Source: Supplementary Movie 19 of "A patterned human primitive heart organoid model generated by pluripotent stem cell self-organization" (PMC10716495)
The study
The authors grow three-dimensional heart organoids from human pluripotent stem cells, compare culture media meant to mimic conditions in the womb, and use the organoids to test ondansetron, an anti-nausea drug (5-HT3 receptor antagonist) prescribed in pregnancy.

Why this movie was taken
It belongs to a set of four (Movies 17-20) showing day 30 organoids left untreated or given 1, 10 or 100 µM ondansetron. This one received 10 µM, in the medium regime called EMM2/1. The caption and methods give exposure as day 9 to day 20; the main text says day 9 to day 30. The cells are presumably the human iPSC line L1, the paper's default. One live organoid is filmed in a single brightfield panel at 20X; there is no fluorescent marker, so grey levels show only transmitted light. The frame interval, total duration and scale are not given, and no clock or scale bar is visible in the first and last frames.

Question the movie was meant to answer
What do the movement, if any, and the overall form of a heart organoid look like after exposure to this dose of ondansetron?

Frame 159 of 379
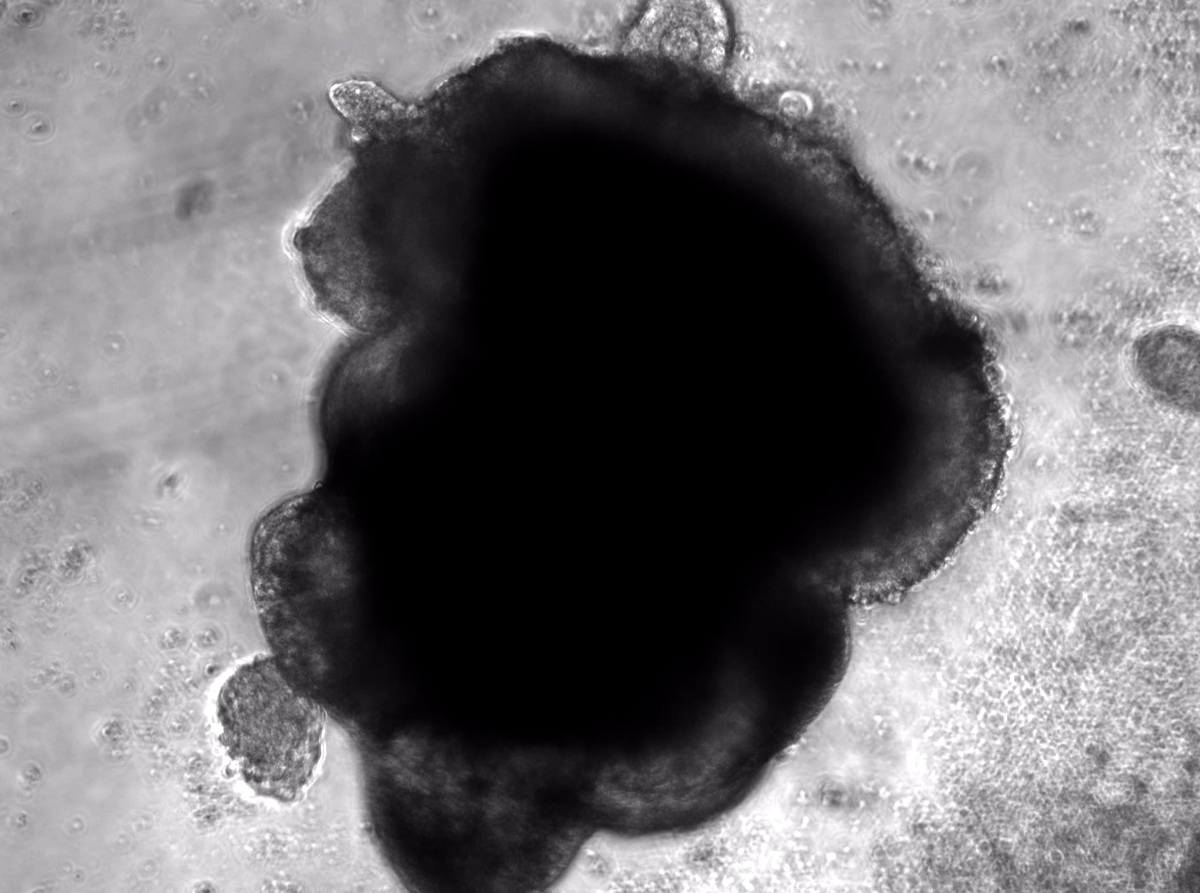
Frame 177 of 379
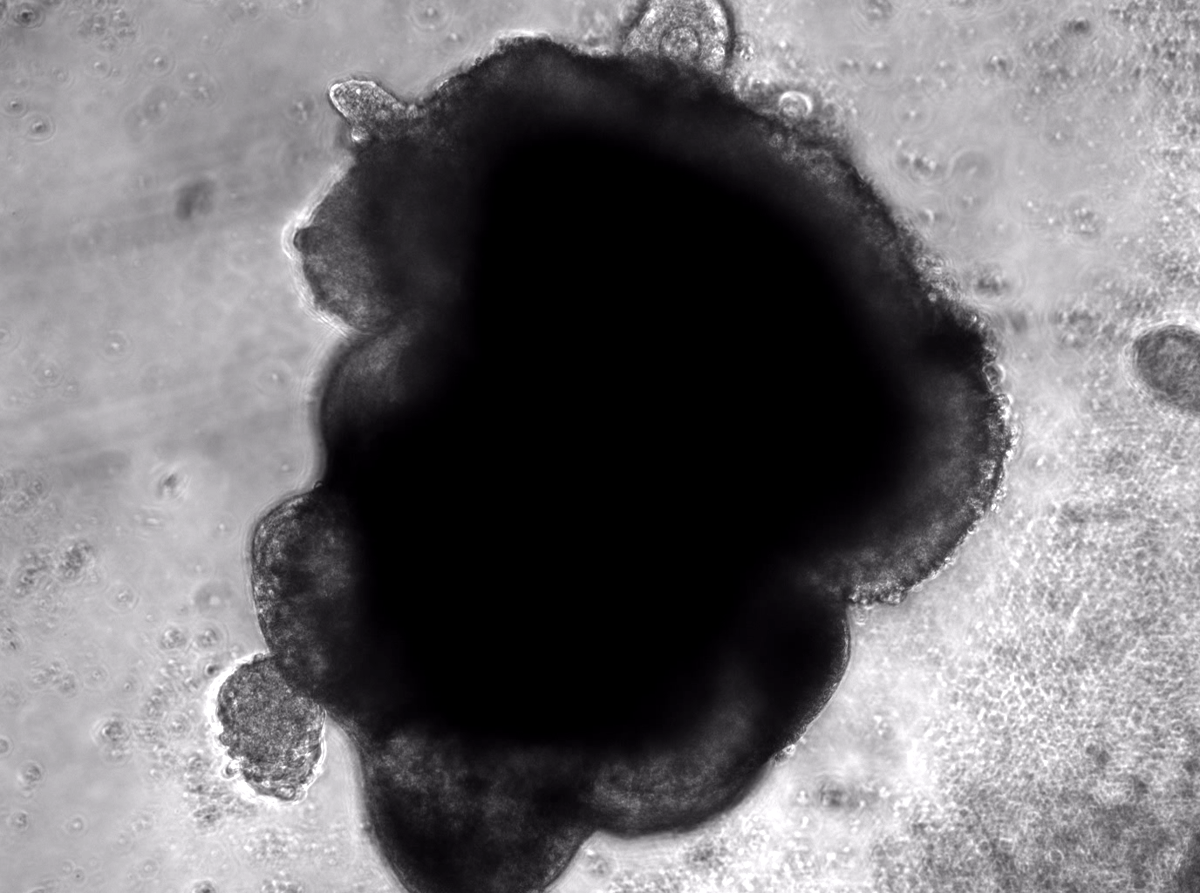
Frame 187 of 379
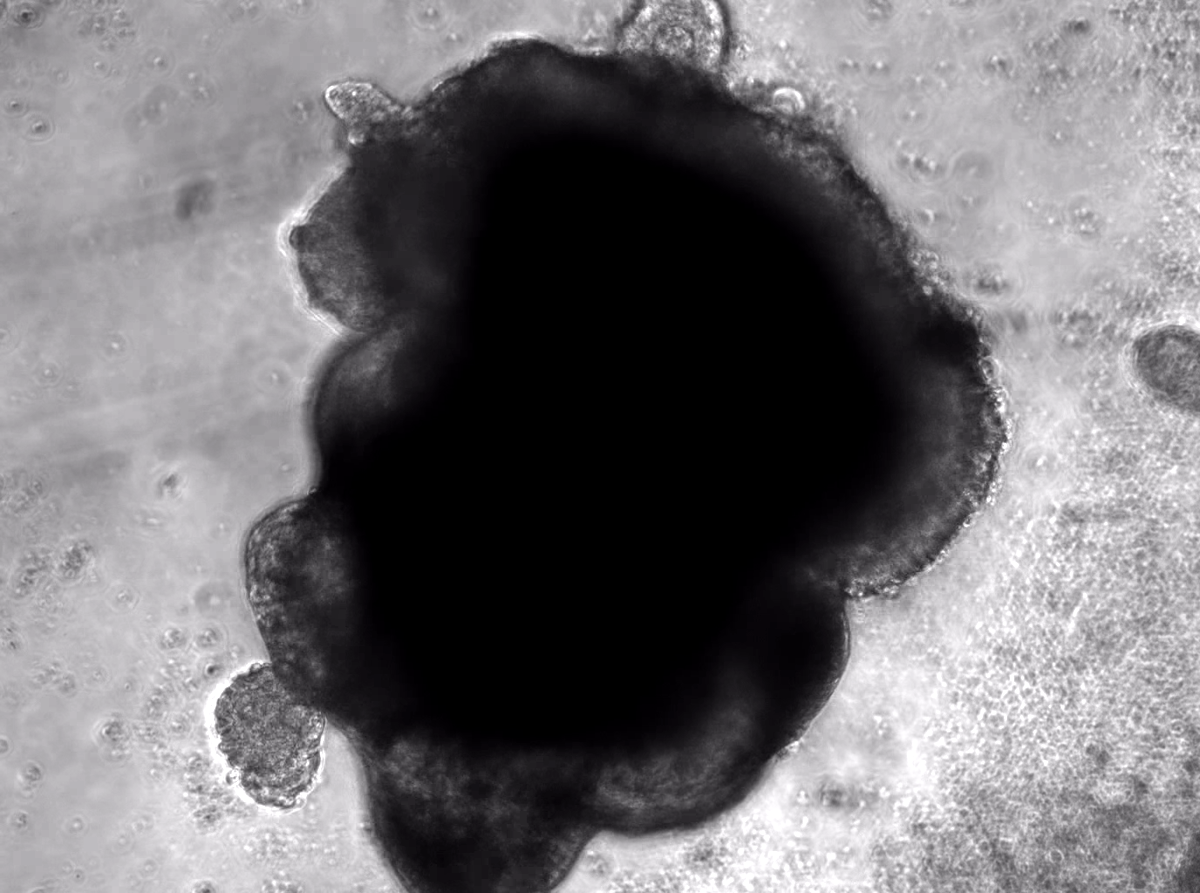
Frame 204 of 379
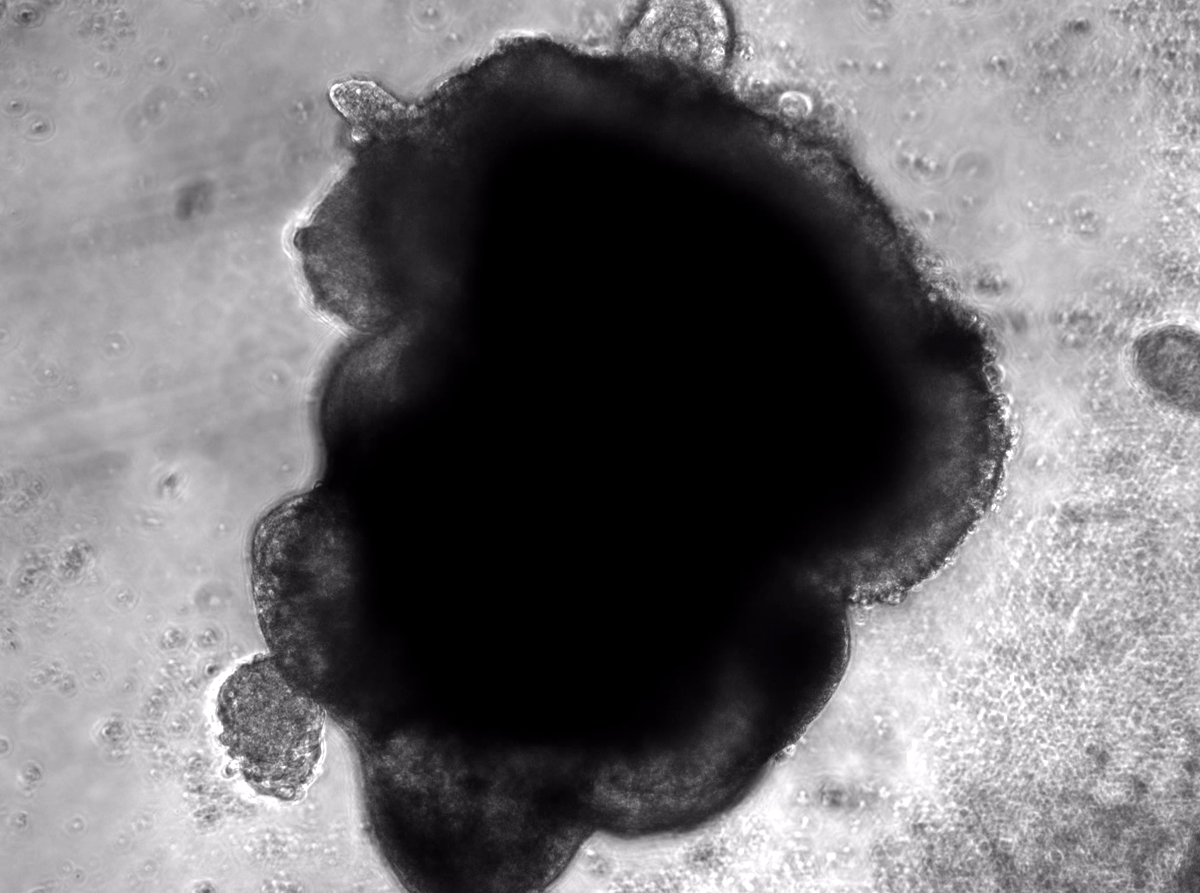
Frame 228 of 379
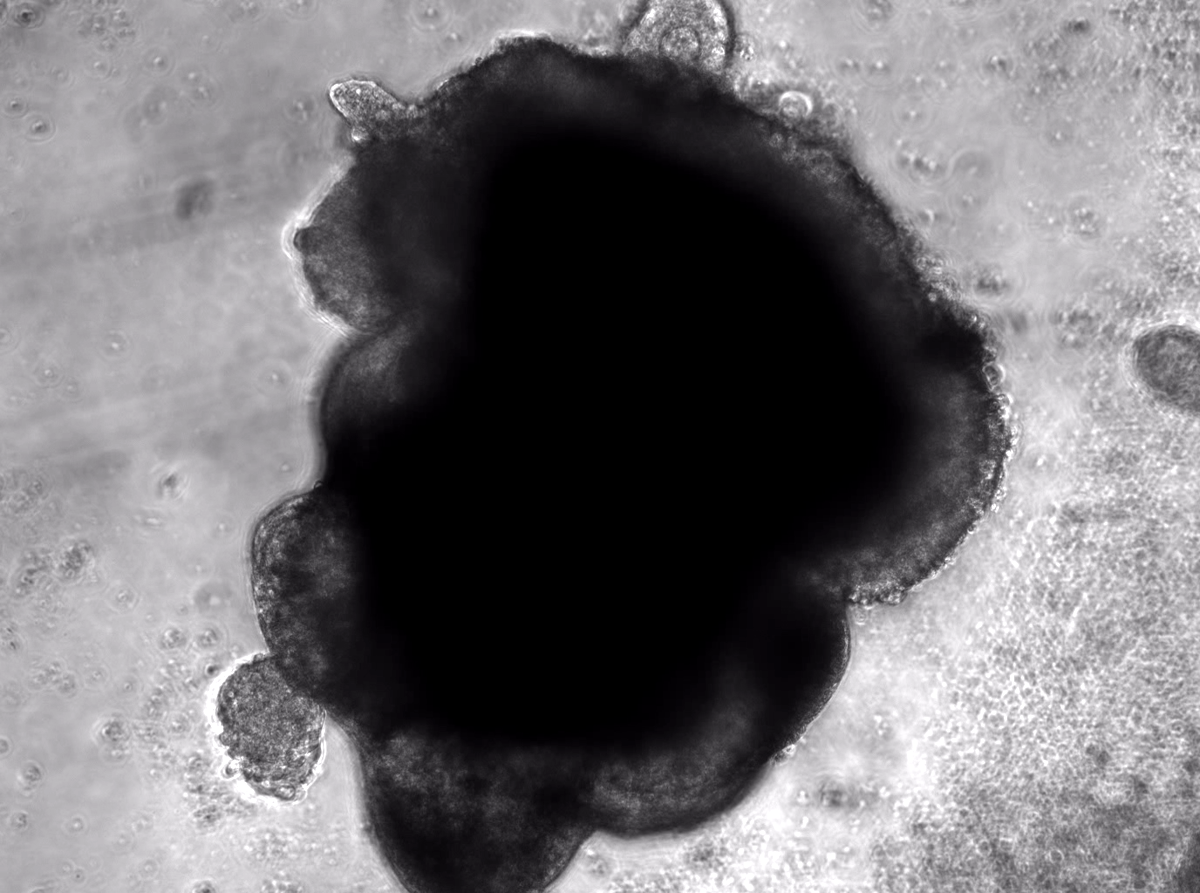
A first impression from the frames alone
Lower tissue starts first and also lets go first, so its twitch looks shorter than that of the rest. Frame-by-frame tracking in the notes shows the lowest lobes nearly fully swung at frame 185, half recoiled by frame 187 and mostly back by frame 190, when the rim and cluster still hold about 70 to 90% of their displacement. Frames 288 to 290 repeat the order. A lighter load could explain an early start, but a much briefer excursion also fits two coupled cardiomyocyte populations with different contraction durations, for example atrial-like (shorter) and ventricular-like (longer) cells. Brightfield cannot identify either. A two-step mechanical response of one muscle mass, in which the lower lobes rebound once the main mass turns, is an equally live explanation.

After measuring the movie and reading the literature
Lower organoid edge moves first, one lobe recoils early
In one drug-treated heart organoid the lower edge moves slightly before the rest at most beats and one lower lobe springs back early at all 13 beats measured, which fits two-step rocking and stretching of a single beating mass, while a separate short-contracting muscle is neither shown nor excluded.

What could not be tested comes first. This organoid has no calcium, voltage or myosin image, and depth motion is invisible in one focal plane, so neither the cause nor the cell types can be settled. One test also went against a simple rocking account: motion of the tissue outside the lower region explains only about half of the lower swing, and the residual falls below half in 0 of 13 beats.

What is seen is a repeatable rocking twitch. The lower-right lobe peaks at frame 185, is near 60% at 187 and at 8-28% by 190, when right-rim patches hold 64-84% and the cluster 77%. It is briefer than the rim, the cluster and the left lobe in 13 of 13 beats: 2.6 frames against 6.5-7.2. The lower-left lobe starts before all six non-lower regions in 12 of 13 beats and the lower-right in 11 of 13, by under half a frame and by hardly anything over the cluster; onset frames are smeared. The first reader's statement is too broad: the lower-left lobe lasts 6.7 frames, and the top edge, at 3.1, is nearly as brief as the lower right.

The lower-right lobe behaves largely as a rigid extension of the rest including its lower-left neighbour: leaving only that lobe out of the fit still predicts its brief swing, with 0.8 of 4.6 px left over (13 of 13 beats). Turning and a reversing sideways shift add and then cancel at the bottom. Lengths, which ignore rigid motion, show real deformation in two phases. The lobe shortens by under 1% early and briefly; the right rim-to-top distance shortens later and for longer (13 of 13). The lobe-to-rim distance shrinks and then grows in 12 of 13. That is what rebound stretch would give, but also what an early, short contraction would give. Against the latter, the lobe's areal strain is long and the lower-left lobe expands briefly. Tilt could produce the small early strain.

I favour two-step mechanics of one coupled mass (about 0.6) over two muscle populations (about 0.2). One untreated and one 1 µM organoid carry a second motion component of similar size, so nothing points to ondansetron.

The paper does not report this. Figs 5, 6 and 8 and Supplementary Fig. 40 show no timing by lobe. The nearest work opened describes early shortening and rebound stretch in dyssynchronous ventricles; microbundle studies report regional asynchrony. What remains new is one organoid's motion pattern. Deciding test: calcium or voltage by lobe, then MYL2/MYL7 staining of the same organoid.

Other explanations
(a) Two coupled muscle populations of different contraction duration; about 0.2. For: early-brief and late-long lengths in 13 of 13 beats, and the brief residual left by the leave-whole-lower-region-out fit; MYL2 restricted to one edge and MYL7 widespread in other 10 µM organoids (Fig. 8a); briefer atrial-like than ventricular-like action potentials in EMM2/1 cells (Fig. 5f). Against: long areal strain in the lobe; brief motion also at the top; lower left not brief.

(b) Tilt or defocus producing the small (0.8%) lobe shortening as the main cause of the residual; about 0.15. For: lower-right sharpness stays low for several frames after onset (about 0.7-0.9). Cannot be excluded.

(c) Pure rigid rocking; under 0.05. Against: distances change by up to 9 px; 0 of 13 beats explained by the leave-whole-lower-region-out fit.

(d) Tracking, codec or blending artefact for the recoil; under 0.03. Against: no duplicate frames, tracker error 0.14 px, no odd/even effect, 13 of 13 beats.

(e) Drug-specific effect: not supported. Second displacement mode 7.9% (untreated), 8.2% (1 µM), 8.7% (here); one organoid each, so no group claim.

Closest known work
Nearest: PMC10716988 (passages opened). The earlier-activated ventricular wall shows early shortening then systolic rebound stretch (62 single-ventricle patients and a two-compartment model). Same: early brief shortening in one part, later shortening in another. Differs: conduction delay known, pressurised ventricle. Left as new: only that a similar two-phase pattern is seen in one free-floating human heart organoid, without electrical proof.

PMC13492994 (opened) and PMC10965069 (opened): brightfield tracking of engineered microbundles, with heterogeneous deformation and strain asynchrony. Same kind of measurement; tissue is held between pillars.

PMC6946709 (opened): atrial engineered tissue has shorter action potentials than ventricular; separate tissues, no coupled lobes.

PMC11035500 (opened): highlight on multi-chamber cardioids with atrial-led calcium spread and shorter atrial action potentials; calcium, not motion.

PMC6224482 (passages opened): Lucas-Kanade tracking of contracting hearts; method precedent.

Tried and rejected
- My earlier reading that whole-organoid rocking mainly explains the recoil: narrowed. Residual under half in 13/13 beats when only lower right is left out, but 0/13 when the whole lower region is left out.
- Affine removal fitted without the lower region: extrapolates badly (predicts -3.4 px in x), not used.
- Duplicate or blended frames: none duplicated, no odd/even pattern, but onset frames smeared.
- Choice of patches for lower-right length: four splits give FWHM 2.4-2.9.
- Lower-right areal strain as evidence of a brief twitch: came out long.
- Lengths in other movies with automatic clusters: second mode 23% (movie 17) and 7% (movie 18) against 9% here; not consistent enough for a trend.
- Milliseconds: not converted, frame interval unknown.

